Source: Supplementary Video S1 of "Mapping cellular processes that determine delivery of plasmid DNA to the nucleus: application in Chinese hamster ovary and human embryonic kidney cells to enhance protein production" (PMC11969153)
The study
The author transfects Chinese hamster ovary (CHO) and human embryonic kidney cells with plasmid DNA by different methods and follows the DNA and the expression of its gene.

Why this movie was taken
To compare two delivery methods in populations of live Flp-In CHO cells. Left panel: Lipofectamine 2000, added to cells already attached to the dish. Right panel: electroporation, done in suspension, with cells moved to the dish just afterwards, so not yet attached at the start. Grey is transmitted light (PMT); red is rhodamine covalently attached to the plasmid DNA; green is eGFP, expressed from a gene on that plasmid. Images are stitched confocal tiles (63x), one about every 4.6 min, with clocks running from 0 to 12 h after transfection. Scale bars 20 µm.

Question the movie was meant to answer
With each method, how do the labelled DNA and eGFP signal change over time, and is there any relation between eGFP expression and cell division?

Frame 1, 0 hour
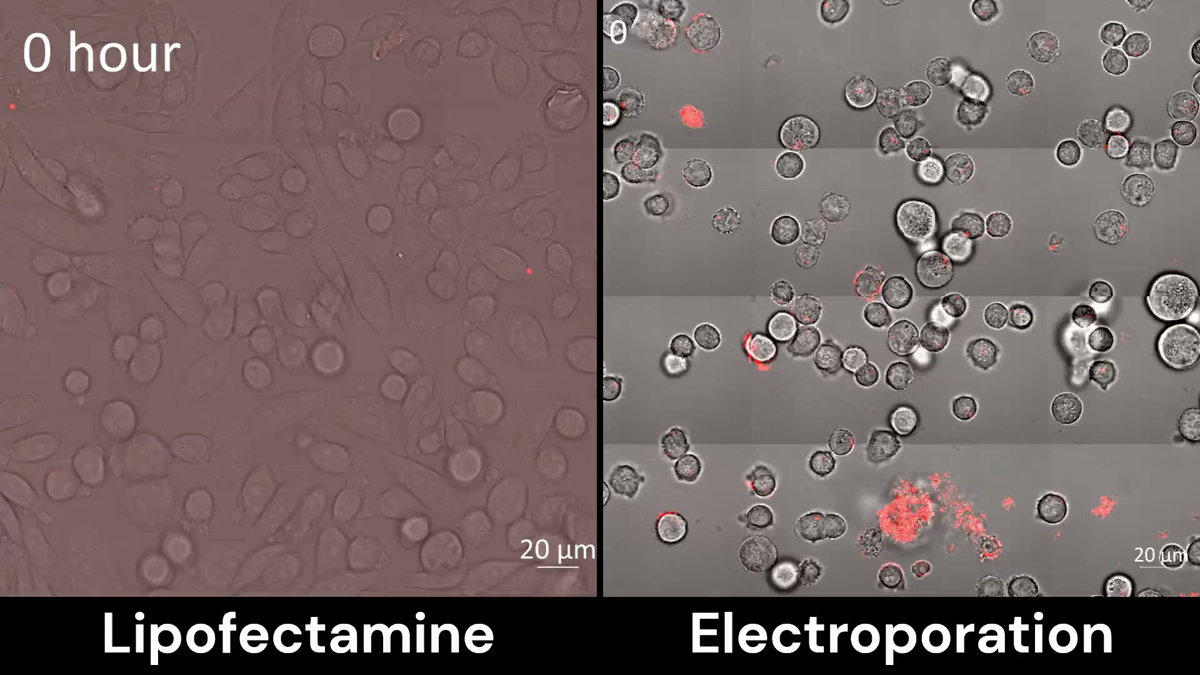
Two populations of CHO cells face the same problem: a plasmid must cross the plasma membrane, travel through crowded cytoplasm and enter the nucleus before eGFP can be transcribed, translated and folded. Rhodamine reports where labelled DNA is, not whether it is intact or readable; eGFP reports that at least some copies are being expressed. In other work, cationic lipid complexes stick to the cell surface, are endocytosed and must escape endosomes, whereas electric pulses permeabilise the membrane and drive DNA onto or into it. Nuclear-envelope breakdown at mitosis may ease the last step, hence the interest in division.

The lipofected cells are already attached, many spread or spindle-shaped and others rounded, some perhaps mitotic. They carry only sparse DNA spots, so few large complexes have settled; the diffuse rhodamine-channel haze cannot be assigned to uptake. The electroporated cells are still spherical, without spread adhesions, yet many already bear DNA as patches at their edges or spots over their bodies. A single optical view cannot separate surface-bound from internalised DNA. Large DNA clumps lie outside cells, probably aggregated plasmid, perhaps with debris from pulse-killed cells. Neither population shows clear eGFP, as expected before expression has had time to begin.

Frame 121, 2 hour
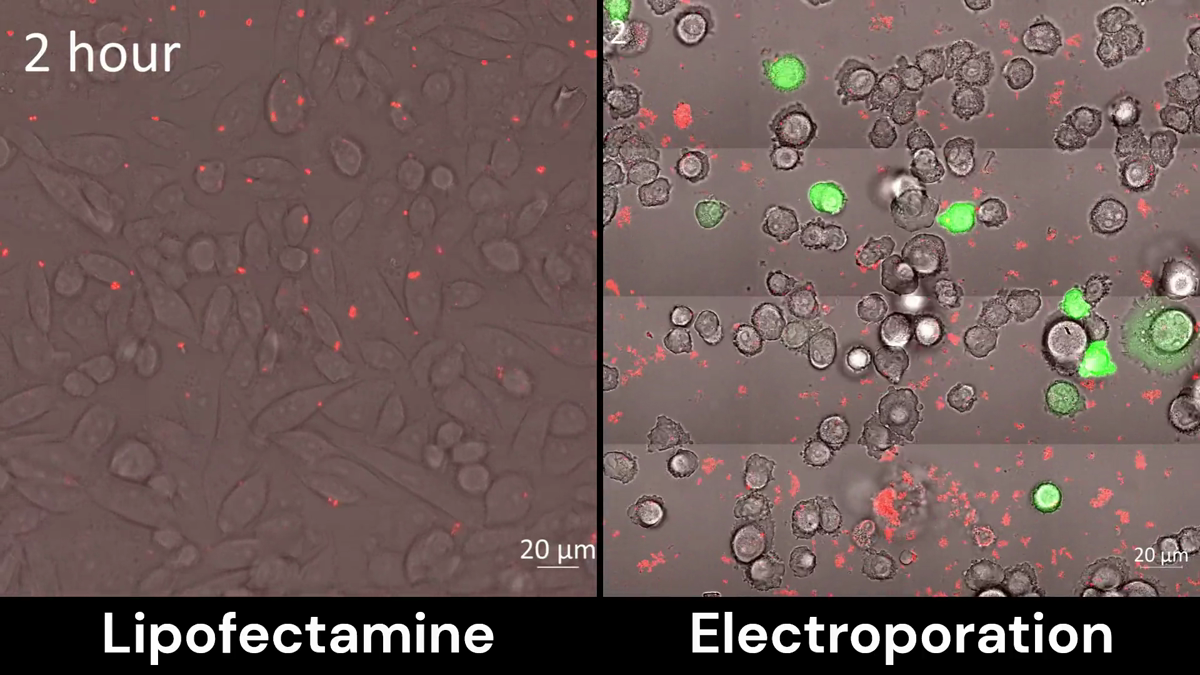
Electroporated cells have already completed the route from plasmid to protein. One cell shows faint eGFP about 20 min into the recording, and by 2 h about ten glow at very different intensities, probably reflecting different numbers of active nuclear plasmids and different start times. Those that can be followed brighten without visibly dividing, so division during the recording is not required for early expression. However, cells in suspension are all round, so mitosis at the pulse cannot be excluded. DNA load is a poor predictor: a cell coated with rhodamine-DNA stays dark, suggesting much of its DNA is stuck outside or otherwise unusable. The population is also recovering and attaching, with ruffled edges and a broad lamella around one large expressing cell.

DNA clumps on the dish appear abruptly, probably mainly because focus moved down to it.

Some of the rounded lipofected cells were indeed mitotic: at least three cleave within the first hour, while DNA complexes are settling, so their nuclear envelopes opened early. DNA spots soon sit on both daughters of one of these divisions. No lipofected cell shows clear eGFP yet; most DNA is probably still at the surface or in endosomes.

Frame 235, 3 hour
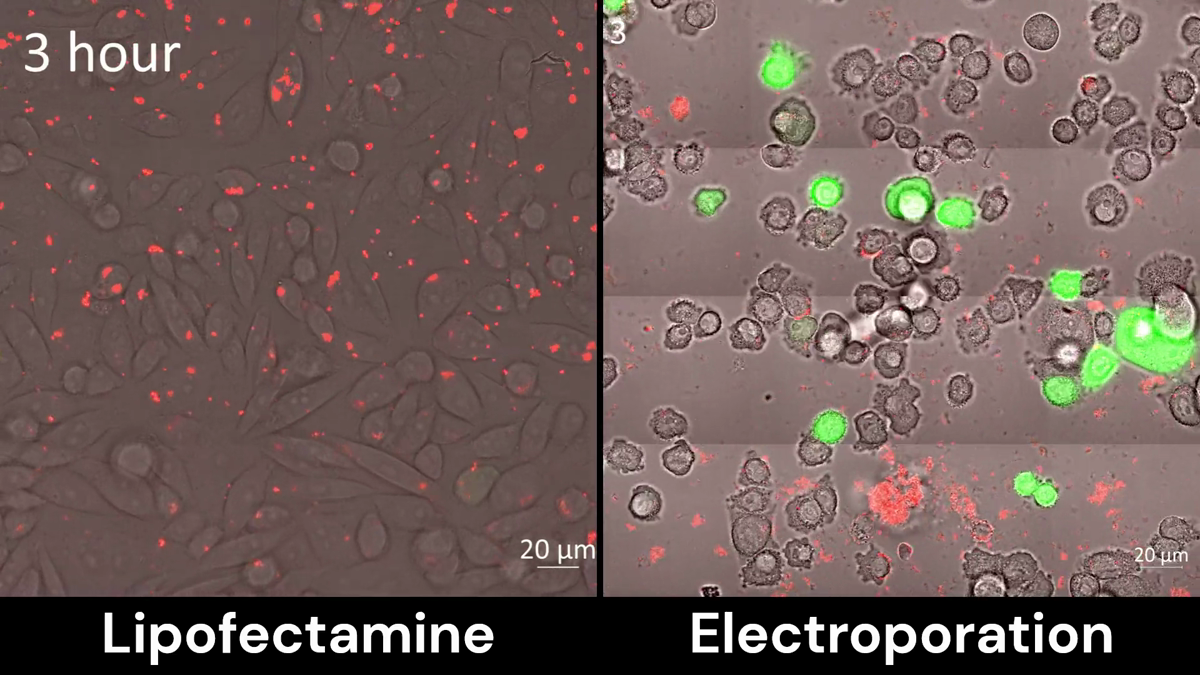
Division now appears in the electroporated population, but after expression rather than before it. A smooth, round cell already bright with eGFP at 2 h cleaves into two similarly bright daughters, which stay paired. Soluble eGFP is probably shared through the common cytoplasm at cytokinesis, so their brightness need not mean that both inherited active plasmid. Because transcription is largely shut down in mitosis, this cell probably made its eGFP mRNA before entering it. This division therefore cannot have started its expression.

Other cells switch on or brighten without visibly dividing, including one that goes from barely detectable to bright. The very large cell flattens and brightens strongly; its size may reflect polyploidy or pulse-induced fusion. A cell edged with rhodamine-DNA remains dark, again separating DNA load from expression.

In the lipofected field, visible DNA rises three- to fourfold within two images, too fast and field-wide for settling alone, so refocusing probably explains most of it; afterwards its amount changes little. Some DNA is clustered over cell bodies. One rounded, DNA-bearing cell gains a faint eGFP tint from about 2.5 h. It is a daughter of a mitosis about 25 min into the recording, so here division came first. In HeLa and U2OS cells, transfection-reagent plasmids were expressed only after mitosis, typically about 150 min later [PMC8776997]; this cell fits that delay.

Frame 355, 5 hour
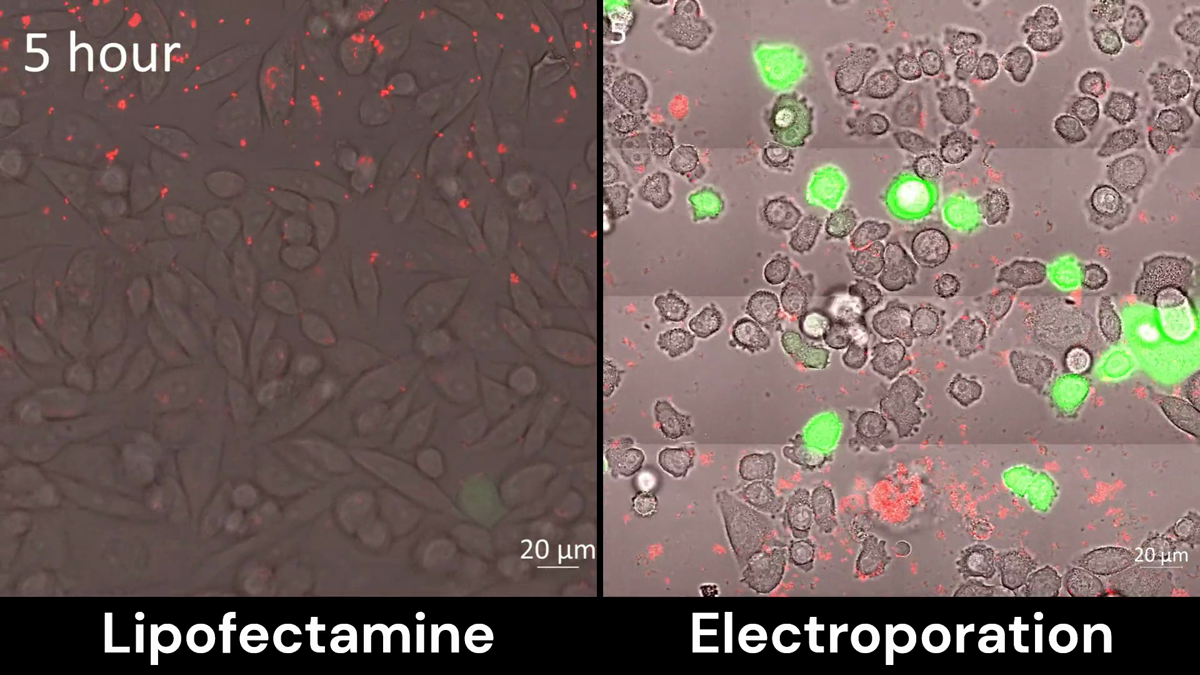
Expression in the electroporated population is now mostly consolidating rather than spreading to new cells. Nearly all the strong expressers were already bright at 3 h. A few faint cells gain slight signal without visibly dividing, while many neighbours attach and spread but stay dark. Two neighbouring dark, smooth, round cells cleave soon after 3 h; their daughters remain dark so far, but have had little more than an hour to make eGFP. The two bright daughters flatten and enlarge side by side, as expected if they re-adhere after mitosis with inherited eGFP; this does not show that both still make it. The very large expresser extends a broad lamella, so high expression has not stopped its spreading. A dark cell still carries rhodamine-DNA along its edge.

In the lipofected population, the faint daughter cell becomes clearly eGFP-positive and flattens without dividing again, supporting the earlier tentative call and the order mitosis, then expression. A dark, long-rounded cell with DNA clumps at its edge also divides near 4 h, giving initially dark daughters: another chance for plasmid to enter re-forming nuclei. DNA spots fade progressively across much of this field, but a tilted focal drift could explain that, so it is not evidence of uptake or degradation.

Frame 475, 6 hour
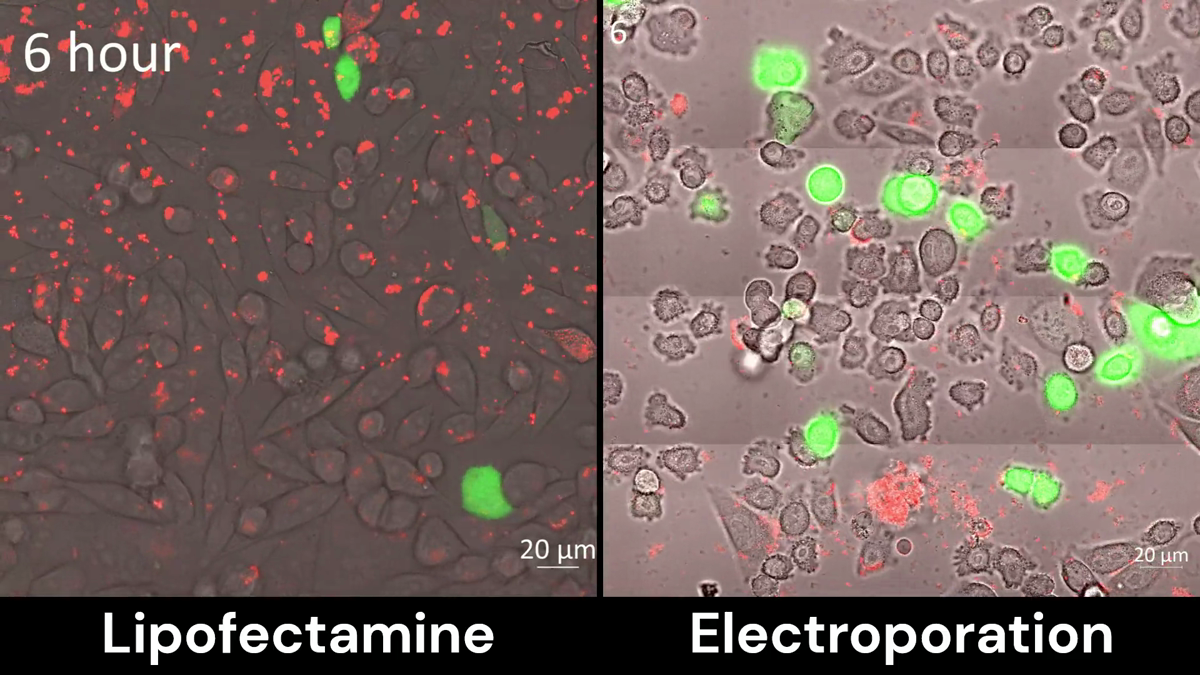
Lipofected cells are now clearly joining in: about four contain eGFP, hours after the first electroporated cells. One was already positive as it settled into view among its neighbours. Beside it, a rounded cell with DNA on it gains faint eGFP from about 4.5 h; followed back, it is probably a daughter of one of the first-hour divisions. DNA and eGFP signals then jump together across the field. Such synchrony indicates restored focus, so the jump measures neither delivery nor synthesis rate, and the earlier DNA fading was largely focal drift. One cell packed with fine rhodamine puncta lacks clear eGFP; its DNA is probably trapped in endosomes, though a dying cell is possible. A spindle-shaped expresser shows no division over the preceding two hours, so recent mitosis does not precede every onset.

In the electroporated population, a bright, spread cell becomes smooth and round, probably entering mitosis with eGFP already made. A dark, round cell cleaves completely at about 5.4 h, so division need not follow expression; its two daughters are still dark, and whether they switch on will be informative. Another small expresser dims while still attached, perhaps through eGFP leakage or dilution as it changes shape, or a focal shift. The earlier daughter pair remains bright.

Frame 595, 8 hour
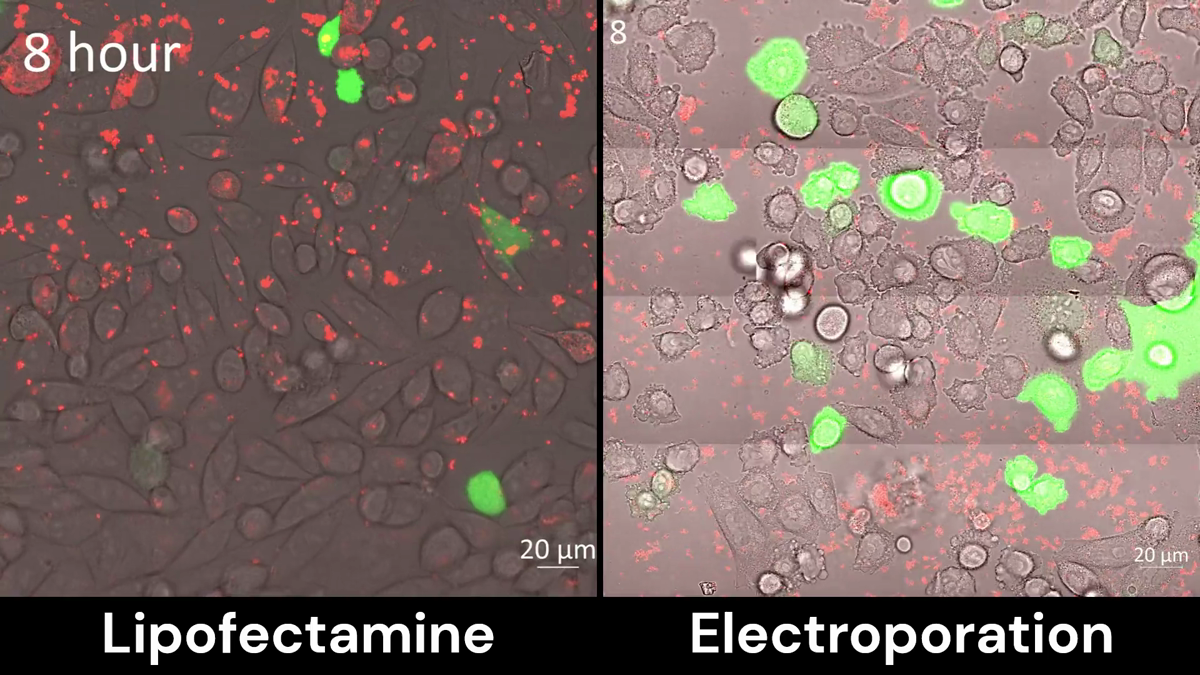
The bright, rounded electroporated cell was indeed in mitosis: it cleaves soon after 6 h into two eGFP-filled daughters, which stay together and re-spread. As in the first division, expression came before cytokinesis. But the reverse order now appears too. The two dark cells that divided soon after 3 h have at least three daughters with faint eGFP by 8 h; one was already tinted and brightening before the focus changed, roughly 3-4 h after cleavage. Plasmid released from the cytoplasm into re-forming nuclei could explain this delayed onset, although late expression unrelated to mitosis remains possible. The pair born at 5.4 h is still essentially dark. A dimmer, once-spread expresser is now smooth and round, perhaps the next to divide, and a dark cell has also rounded up.

At 8 h the focal plane drops to the dish, exposing broad lamellae and scattered DNA that were probably there already. The small expresser that had dimmed returns bright and well spread, so its earlier dimming was probably focal rather than eGFP loss.

In the lipofected population, another cell slowly gains faint eGFP and a weak expresser brightens and spreads, continuing the late, staggered onset. The new expresser arose where a cell stayed rounded for about two hours and then gave way to two refractile bodies, so it may be a mitotic daughter, but cleavage was not resolved. A large cell full of rhodamine-DNA lacks clear eGFP, again suggesting DNA held in endosomes.

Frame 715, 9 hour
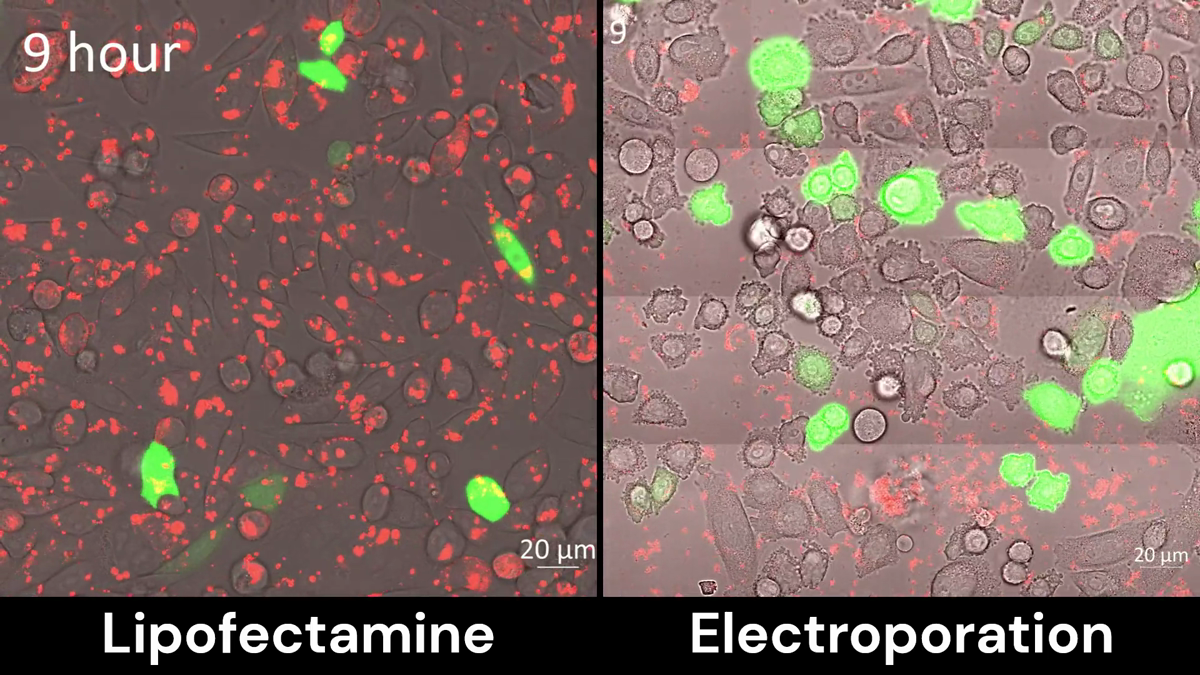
Division is now common in the electroporated population, among expressers and non-expressers alike. The dim, rounded expresser was indeed in mitosis: it cleaves into two similarly faint daughters that re-spread together. A brighter, spread cell rounds up and also becomes a bright pair within the hour, again dividing after expression began. More telling, both daughters of the dark cell that cleaved at 5.4 h now contain faint eGFP and brighten together under steady focus, about 2.5 h or more after cytokinesis. Their near-simultaneous onset suggests that usable plasmid reached both nuclei around that mitosis, though its entry is not seen. The daughters of the 3 h divisions also brighten. At least three other dark, rounded cells divide in this interval and their daughters remain dark; they may lack usable DNA or simply need more time.

In the lipofected population, restored focus abruptly reveals DNA in the lower half of the field. A daughter of the dark cell that divided near 4 h now turns eGFP-positive and keeps brightening, 3-4 h after cleavage. The weak expresser also brightens and two spread neighbours gradually gain faint eGFP without visibly dividing, so synthesis is probably continuing. Bright cells still carry discrete rhodamine spots, suggesting that much of their DNA stays in complexes or endosomes while a small fraction is expressed.

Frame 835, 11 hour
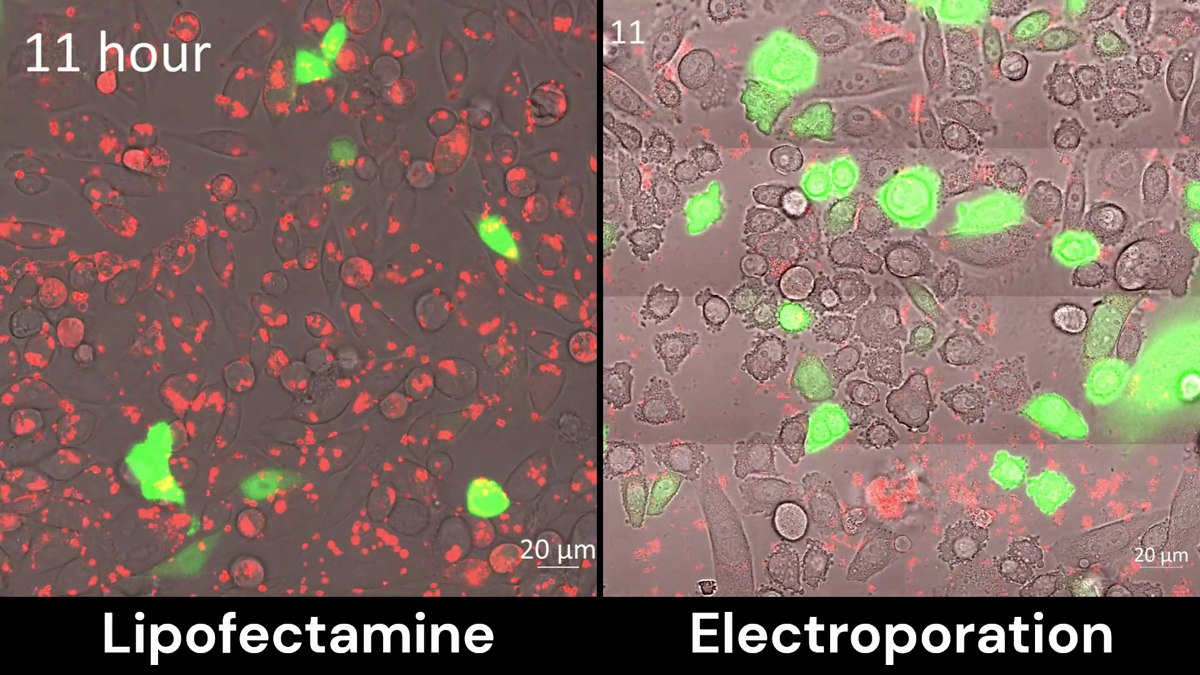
In the lipofected population, expression is still building: two faint, spread neighbours brighten gradually under steady focus without visibly dividing, supporting continuing synthesis after a late start. The daughter cell that switched on near 8 h keeps brightening while still rounded, and a DNA-loaded round neighbour, probably its sister, gains weak eGFP. The brightest expresser grows larger and extends ragged processes. DNA spots remain plentiful in both dark and expressing cells. One blebbing cell that carried rhodamine rounds up and fills almost evenly with the label, probably dying, with its membranes failing; this would not be successful delivery.

In the electroporated population, daughters of expressers re-spread and keep their parents' ranking: bright pairs stay bright and the dim pair elongates but stays faint, as expected of shared, stable eGFP. The daughters of the dark cell that cleaved at 5.4 h behave differently: both have roughly doubled their signal since 9 h, so they are making new eGFP rather than inheriting it. Several other round, dark cells have given way to smaller neighbours, probably daughters, which remain dark. One small, compact cell now looks strongly eGFP-positive, but a loosely attached, slightly green cell was already there, so it may have settled into focus rather than switched on. The very large expresser blurs and its outline shrinks, suggesting lamella retraction, although it may have left focus.

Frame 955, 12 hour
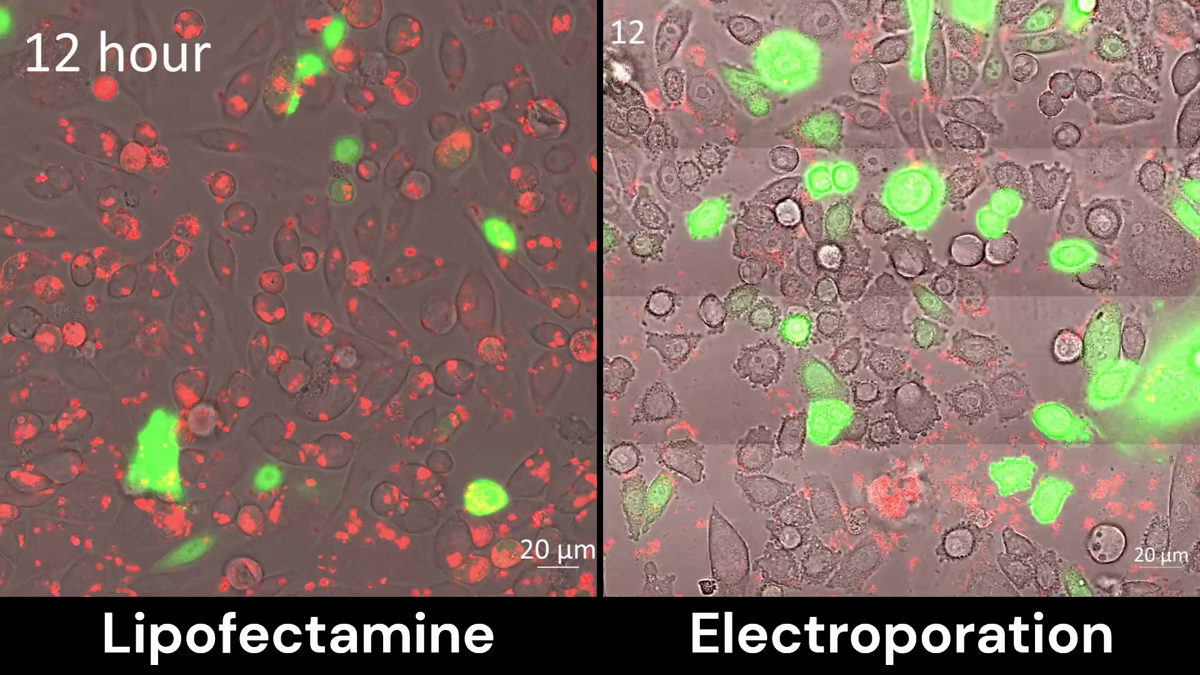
Two neighbouring electroporated cells show division and expression side by side. A bright expresser and the broad, dark cell beneath it each retract, round up and cleave almost together, the dark one slightly earlier. They leave a bright pair beside a dark pair, so each lineage keeps its state immediately after mitosis, before new eGFP could accumulate. A separate round, dark cell also divides without its daughters lighting up. These daughters are too young to judge, because the dark cells that divided near 3 and 5.4 h needed at least two hours before their daughters showed eGFP; those daughters are still positive, the 5.4 h pair brighter than ever. A pair born dark near 8 h remains dark four hours later. By 12 h division is therefore not necessary for onset in the early expressers and does not guarantee it, but in several late expressers it came first. Earlier bright pairs remain bright.

In the lipofected population, one faint, spread cell shrinks into a compact, brighter body; contraction probably concentrates its eGFP, so this need not mean faster synthesis. A bright cell extends a narrow process. Most DNA-loaded cells remain dark, consistent with delivery stalled after binding or uptake, while the few expressers show that a minority of plasmids get through.

